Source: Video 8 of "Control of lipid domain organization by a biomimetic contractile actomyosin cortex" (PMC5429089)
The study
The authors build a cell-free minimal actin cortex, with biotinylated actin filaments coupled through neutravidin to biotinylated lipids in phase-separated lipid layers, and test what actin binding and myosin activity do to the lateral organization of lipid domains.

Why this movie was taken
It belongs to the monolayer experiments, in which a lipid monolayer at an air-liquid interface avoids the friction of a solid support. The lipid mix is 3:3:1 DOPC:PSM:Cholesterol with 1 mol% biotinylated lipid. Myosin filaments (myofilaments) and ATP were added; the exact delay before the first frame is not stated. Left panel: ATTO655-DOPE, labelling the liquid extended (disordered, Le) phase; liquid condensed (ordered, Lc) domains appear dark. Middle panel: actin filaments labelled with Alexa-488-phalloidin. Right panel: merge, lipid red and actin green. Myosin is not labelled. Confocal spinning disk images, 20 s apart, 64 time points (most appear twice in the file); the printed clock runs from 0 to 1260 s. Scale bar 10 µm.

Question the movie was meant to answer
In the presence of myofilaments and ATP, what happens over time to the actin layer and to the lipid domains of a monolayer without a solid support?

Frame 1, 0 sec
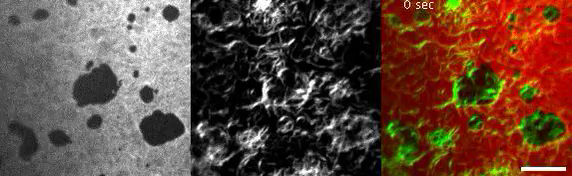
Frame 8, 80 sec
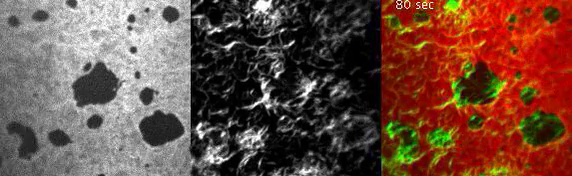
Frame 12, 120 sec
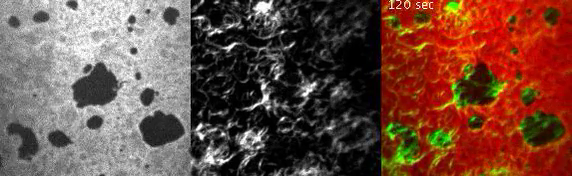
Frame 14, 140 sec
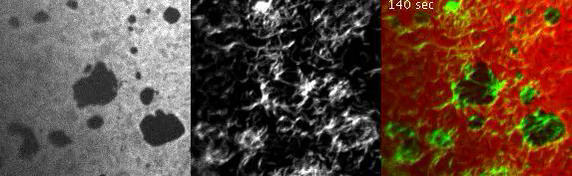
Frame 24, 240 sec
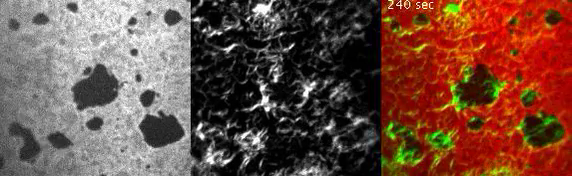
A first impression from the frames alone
A slow, non-uniform convergence of the whole layer that my notes missed. My notes say no domain travels, but the contact sheets suggest otherwise. By eye, the 4 µm domain, the tiny domains and the Le actin strand near them move about 2-3 µm toward the large lower domain. The streaked tiny domain and the central domain move about 1.5 µm, while the far rim of the large domain hardly moves. The spacing between the middle tiny domain and the streaked one shrinks by roughly 10-15%. Much of the shift comes before about 700 s, and then it slows. Stage drift would move everything equally, so a gradient suggests a field-scale compressive strain on top of the local foci. It could be cortex contraction dragging an unsupported monolayer, or subphase and meniscus flow. If it is contraction, the layer does contract as a connected sheet, only weakly, which would change the reading of purely local contraction.

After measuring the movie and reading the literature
Whole lipid-actin layer slowly shortens along one axis
In one 21-minute movie, the imaged patch of a floating lipid layer and its actin coat shortened by about 7-8% along one direction and lost about 4-7% of the area between landmarks, while the lipid islands did not shrink; whether myosin is the cause could not be tested.

First, what cannot be tested: no monolayer time lapse without myosin or ATP exists and nothing marks the disordered lipid itself, so the cause is inferred. All of this rests on one field in one movie.

What is seen is firm. Ten of ten ordered domains move down the image, by 3.4 µm at the top and under 1 µm near the bottom, while the lower rim of the large domain hardly moves. Seven of ten spacings shrink by 4-9%, two across the top widen by 3.9% and one stays put. Patch tracking of lipid and actin gives the same field, about 8% shortening along y and 1% widening along x. The tracker returns known strains on synthetic movies and almost none for rigid motion.

Two details of the first reading change. The motion is not toward the large domain, since the far left descends too: this is shortening along one axis. And the slowing is gentle, with about two thirds done by 700 s.

Area between landmarks falls by 4% in the domain fit and 6-7% in patch tracking, and 8 of 8 domain polygons shrink. The loss remains when the surroundings of the central, large and 4 µm domains are removed, so local foci are not enough. The ordered domains keep their total area, within 1-3% at three thresholds, which argues against an optical effect; drift cannot make a gradient. The simplest reading is a weakly contracting connected actin net that carries the ordered domains as passengers while disordered lipid leaks out.

Several results pull the other way. The strain has one axis, and some large domains are themselves widened across it, as shear by subphase or meniscus flow would do. Such flow, alone or mixed in, is not excluded, though the area loss and sealed chamber speak against it alone. The supported bilayer of Video 5 shows a smaller loss of the same sign, 1.5% at about the same time, so it is not a clean zero. Of two other monolayer fields printed as stills, 4D seems to repeat the shortening by eye and 4B does not.

The paper says the actin layer contracts and mentions macroscopic motion of domains, but marks only local shape change and fusion. Sheet contraction is well known on bilayers, in free gels and in droplet cortices. This is a new case of a known kind. The decisive test is the same tracking with and without ATP, with passive tracers in the disordered phase.

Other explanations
1) Subphase, meniscus or Marangoni flow moving and shearing the film, actin passive: explains translation, one-axis shortening, x-widening and sheared Lc domains; does not easily explain area loss in a nearly incompressible film (established knowledge, not tested here). Chamber was sealed against evaporation. Cannot be excluded, alone or mixed; about 23%. 2) Real lateral compression of the monolayer: total Lc area rose only 1-3% by half-contrast thresholds, though small domains rose more (up to 35% for the streaked one, near resolution); a small compression with some condensation is not excluded; about 9%. 3) Optical tilt or illumination: strain steps follow left-right brightness weakly (r = 0.08 for Uyy, 0.23 for div); foreshortening of 7% needs about 22 degrees, 16 µm over the field, and would shrink the Lc domains too, which it does not. About 3%. 4) Stage drift: makes no gradient, though it may add to the common downward shift; under 3%. 5) Sum of local foci only: loss persists with their surroundings removed; about 3%.

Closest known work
Nearest opened: PMC5007339, actin on a supported bilayer with light-activated myosin: negative divergence of the actin flow and strain that rises linearly, then plateaus. Same: sheet contraction and the same measure. Left as new: lipid domains of an unsupported monolayer carried in that strain field. PMC6018151 (opened): free actomyosin sheets contract as a poroelastic gel, final lateral strain 80-90%, no lipid. PMC7349012 (opened): biotin-anchored cortex on a droplet lipid monolayer, local contractions build into large-scale flows; no lipid domains or planar strain. PMC5429089 (source, opened): local domain deformation and fusion. PMC3996625 (abstract only): cortical flow in droplets. None of those opened plots lipid domains as tracers of a field-wide contraction at an air-water interface; a work outside the open collection could.

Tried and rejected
A first domain fit with a poorly segmented tiny domain at the top edge gave div -0.039 (interval -0.12 to -0.017); repeated without it. Tiny-domain areas by a background-relative threshold rose 15-25%; with half-contrast thresholds most rose less, except the streaked one. A check returned nothing and was rerun as a check. Convergence on the large domain was rejected. Actin intensity was not used as density because lighting shifts across the field. Dense vectors exceed domain displacements by about 1-2 px at many places, so the domain value (4%) and dense value (6-7%) are given as a range.

